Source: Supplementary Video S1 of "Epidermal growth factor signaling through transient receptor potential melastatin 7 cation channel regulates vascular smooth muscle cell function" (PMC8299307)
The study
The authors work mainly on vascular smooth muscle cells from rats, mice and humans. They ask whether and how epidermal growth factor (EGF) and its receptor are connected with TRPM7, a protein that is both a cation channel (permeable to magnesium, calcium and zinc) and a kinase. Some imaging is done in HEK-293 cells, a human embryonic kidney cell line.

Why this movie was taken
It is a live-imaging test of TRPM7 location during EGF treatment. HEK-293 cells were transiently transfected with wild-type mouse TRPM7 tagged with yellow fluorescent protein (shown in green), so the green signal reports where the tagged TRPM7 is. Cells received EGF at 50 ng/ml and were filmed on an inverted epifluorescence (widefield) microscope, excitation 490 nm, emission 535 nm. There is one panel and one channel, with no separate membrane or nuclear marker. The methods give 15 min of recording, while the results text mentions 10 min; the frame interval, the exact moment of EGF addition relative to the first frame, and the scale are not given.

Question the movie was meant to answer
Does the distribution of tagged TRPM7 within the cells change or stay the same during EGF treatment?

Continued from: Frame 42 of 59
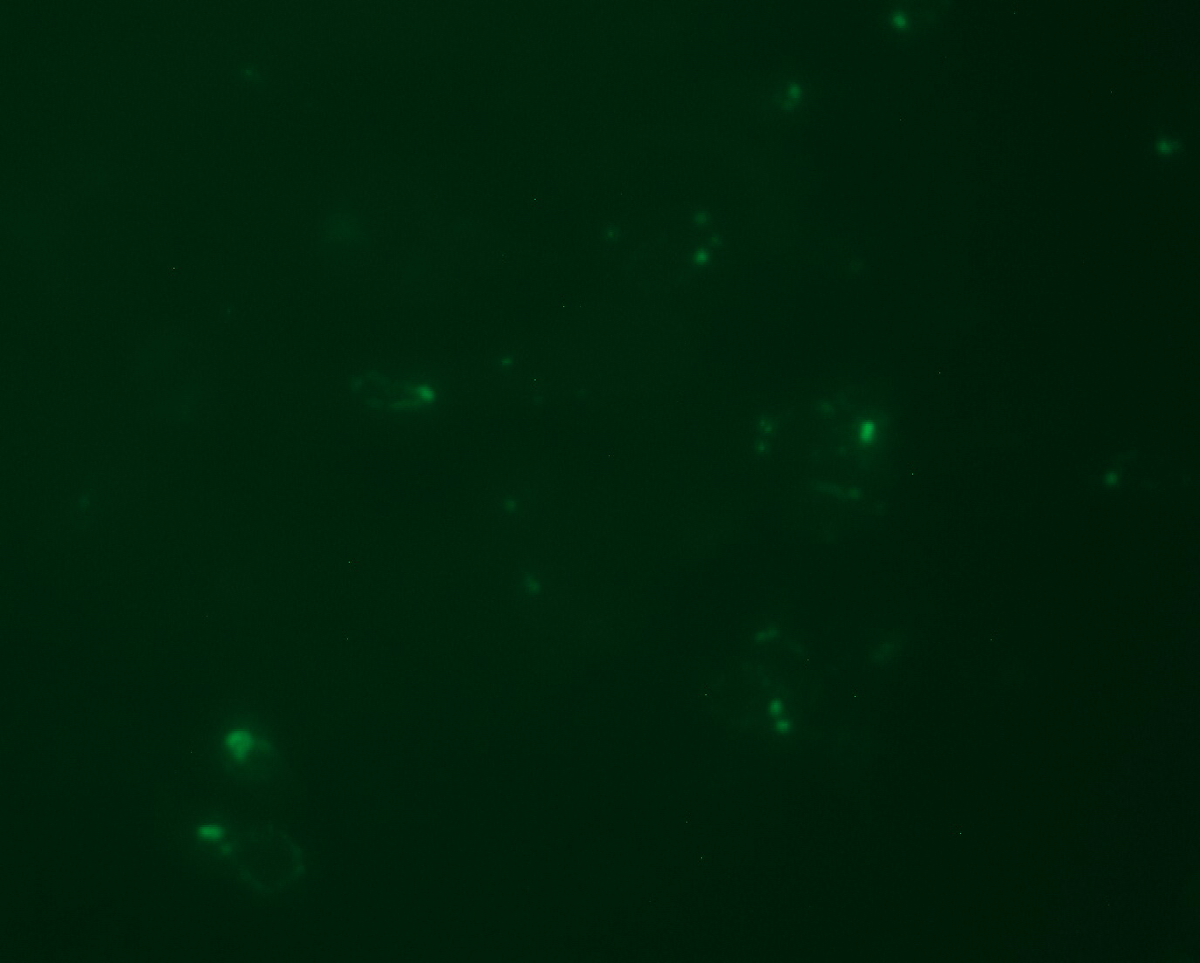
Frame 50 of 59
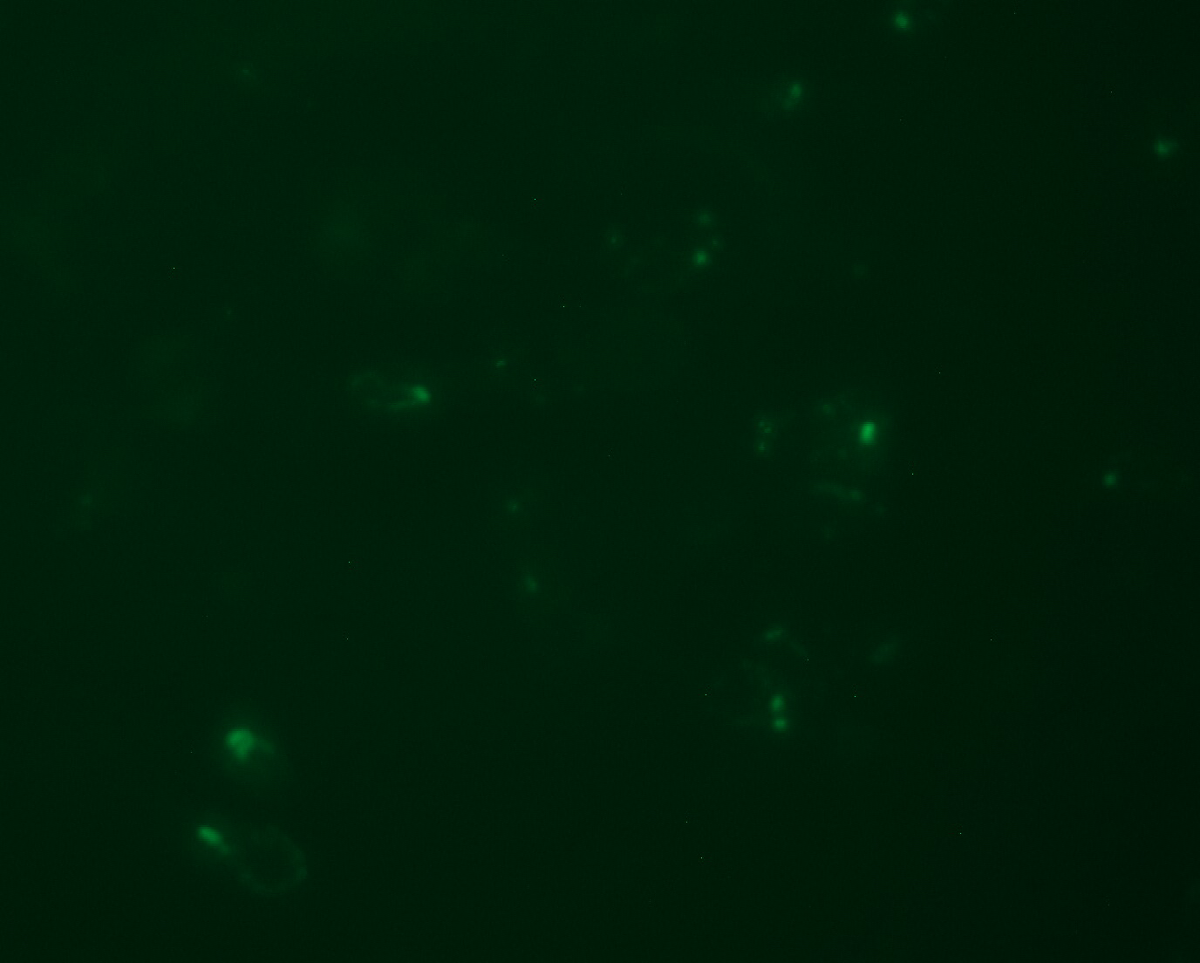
The cells keep tagged TRPM7 in its internal pools, while one organelle beside the faint ring reorients. Its elongated bright cluster holds still at first, then in the second half of the interval swings by about 25°, back against its earlier slight turn, until it lines up with its small companion. The gap between them fills in as it turns, leaving one slanted streak pointing at the ring. The two were continuous early in the recording, so they may be lobes of one Golgi-like or endolysosomal body whose narrow link comes and goes from view, or separate compartments now docked or overlapping; widefield cannot show whether they fused.

In the cell with paired bright bodies, the pair pivots slightly, while the short streak persists and creeps sideways. This makes a lasting change in that compartment's shape or tilt more likely than a momentary flicker. In the cell with the beaded oval, the cluster shifts slightly toward the oval's far end.

These movements differ between cells and show no common inward or outward direction. Still no surface outline or wave of new peripheral puncta appears, so bulk TRPM7 redistribution remains unsupported this late in the recording.

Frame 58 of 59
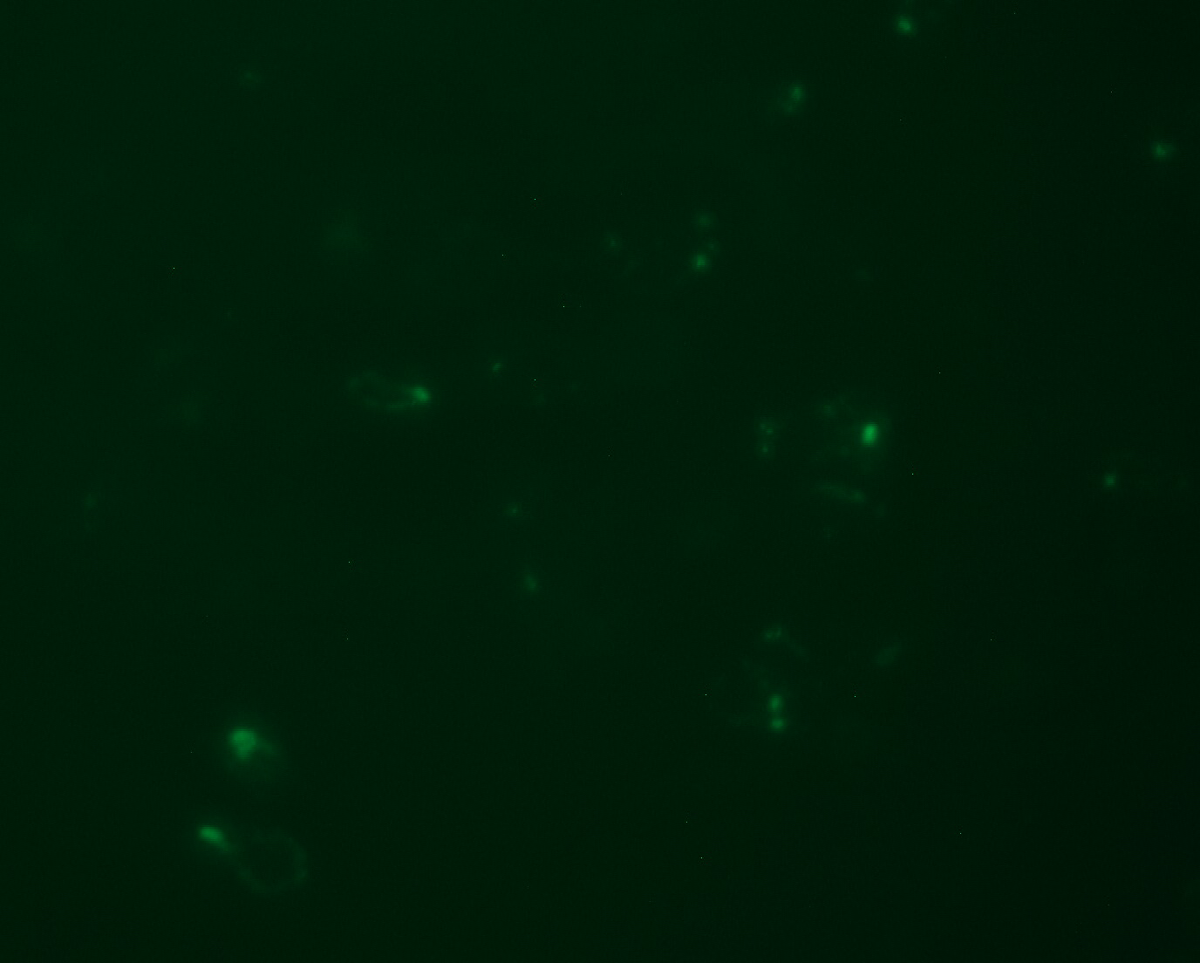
The cells end the recording with tagged TRPM7 in essentially the same internal pools where it began, and this last interval is quieter than the one before. The cluster beside the faint ring stops its marked turning and keeps pointing at the ring, and both shift together slightly, so the slow approach seen earlier has paused. In the multi-punctate cell, the curved element keeps its bright knob at one end, as it has since they came into line. Such lasting contact favours a vesicle held against a tubule, or a bulge of the tubule itself, over a chance crossing.

Other puncta creep less than their own width, with no shared inward or outward flow, and no surface outline forms. The movie therefore supports a largely unchanged distribution during EGF treatment. It cannot exclude small surface exchange, or EGF acting on TRPM7's channel or kinase activity in place, and there is no untreated comparison.

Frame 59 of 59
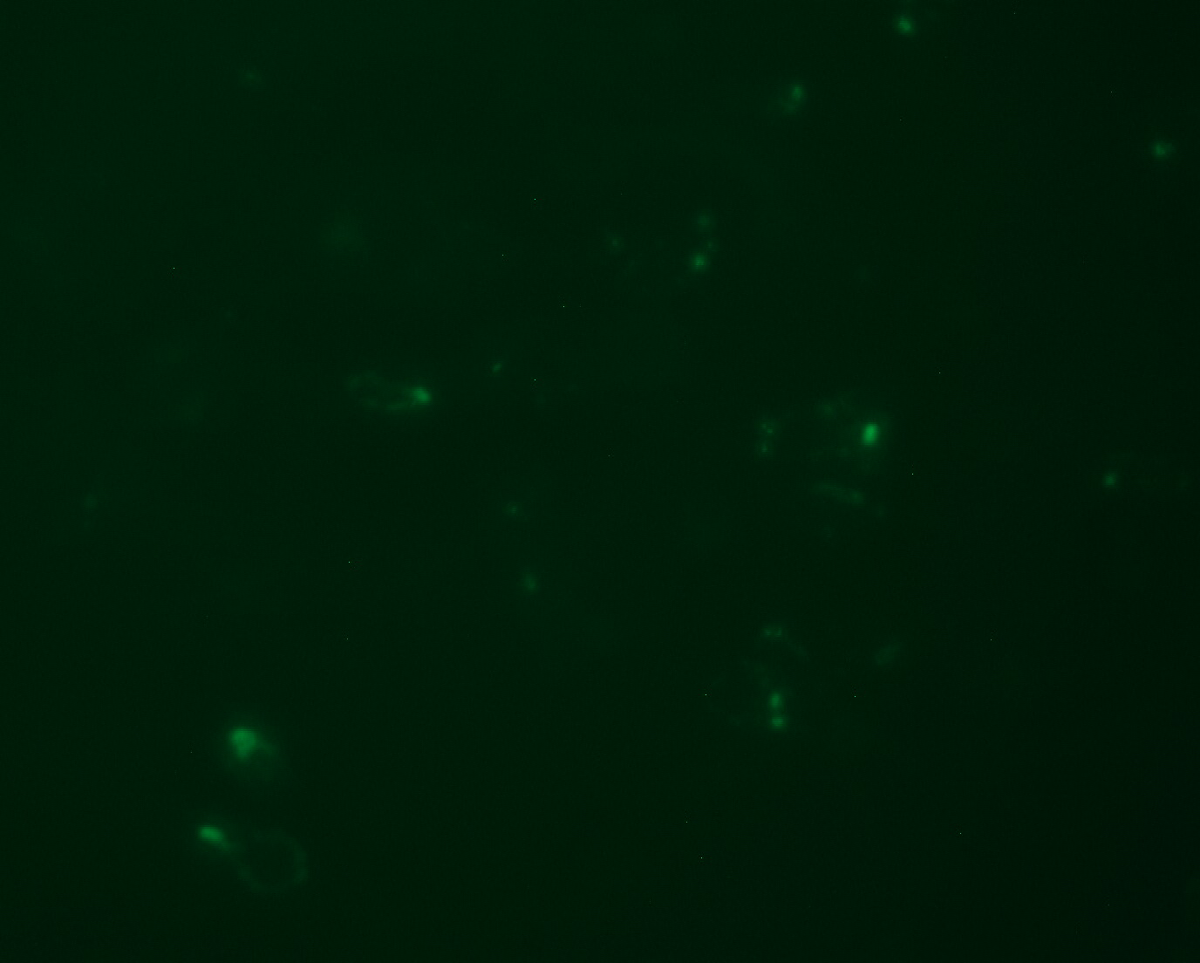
The cells do not visibly move tagged TRPM7 over this single step. The juxtanuclear clusters, the paired bright bodies, the knobbed curved element and the streak pointing at the faint ring hold their places, and no surface outline or new peripheral puncta appears. The short streak in the paired-body cell looks slightly more like two touching dots, but it was already two-lobed, so this is within frame-to-frame variation and is not evidence of an endosome dividing.

Such stillness suggests that most visible TRPM7 sits in large, slowly moving compartments rather than in rapidly trafficking carriers. The recording therefore ends without bulk relocation during EGF treatment, within the limits already noted: a dim surface pool, unknown EGF timing and no untreated cells.

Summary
These HEK-293 cells make YFP-tagged TRPM7, a cation channel fused to a kinase. From other work, TRPM7 passes through the ER and Golgi and acts both at the plasma membrane and in vesicles, while EGF activates its receptor and drives receptor endocytosis. Its relative TRPM6 moves from the cytosol to the membrane of kidney cells after EGF (PMC6515203), so relocation was a reasonable expectation. The frame interval is not given; evenly spaced frames over 10–15 min would be about 10–15 s apart.

At frame 1, the tagged channel already sits mainly in compact internal clusters and puncta. Diffuse signal falls by over a quarter across cells and background between frames 1 and 2 while the clusters keep their brightness, so a change in the medium is likelier than TRPM7 recruitment or a weaker lamp; a slower decline follows. The compartments then creep slowly, with no shared inward or outward flow, as detail gradually blurs across the field. Beside the faint ring, a small companion separates from its cluster by frame 18; by about frame 26 a bright punctum sits on the end of the curved element; by frame 42 one punctum has become a streak; between about frames 46 and 50 the cluster turns and lines up with its companion again. By frame 59, the same main pools remain, without a strong surface outline.

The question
The bulk distribution of tagged TRPM7 stays essentially the same: the main clusters recognisable in frame 1 are still present in frames 10, 34, 50 and 59, with only local movement and changes of form. Thirteen clusters and puncta followed from frame 2 to frame 58 keep a median of about nine-tenths of their signal above background. No continuous surface outline or wave of new peripheral puncta develops.

The movie answers the question partly. It argues against large-scale relocation during the recording. It cannot exclude small or dim exchange with the plasma membrane, because widefield haze, drifting focus and the lack of a membrane marker hide it. EGF timing is unknown, no untreated cells are shown, receptor activation is not measured, and an overexpressed tagged pool may not behave like native TRPM7.

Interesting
1. In two cells, a bright cluster borders a faint ring or beaded oval throughout. This could be a Golgi or endolysosomal pool beside the nuclear envelope/ER, or a cell edge or large vacuole. Confidence in the pairing is fairly high, in its identity low. Nuclear, Golgi (GM130), ER and LAMP1 markers would test it.

2. Beside the ring, the companion is continuous with its cluster in frames 1–2, clearly apart by frame 18 and bridged again from about frame 46. One lobed organelle could be stretching and relaxing, or a vesicle could pinch off and dock again. Confidence in the gap opening and closing is fairly high, in fission or fusion low. Confocal z-stacks with photobleaching of one lobe would show whether they share a membrane.

3. In the paired-body cell, a punctum is two-lobed around frames 10–20, compact at frame 34, a streak by frame 42 and like two touching dots at frame 59. It could be a dumbbell-shaped body rotating, two touching vesicles, or an endosome tubulating or dividing. A local change is fairly likely, its mechanism uncertain. Fast confocal imaging with Rab5, Rab7 or retromer markers, plus untreated cells, would test it.

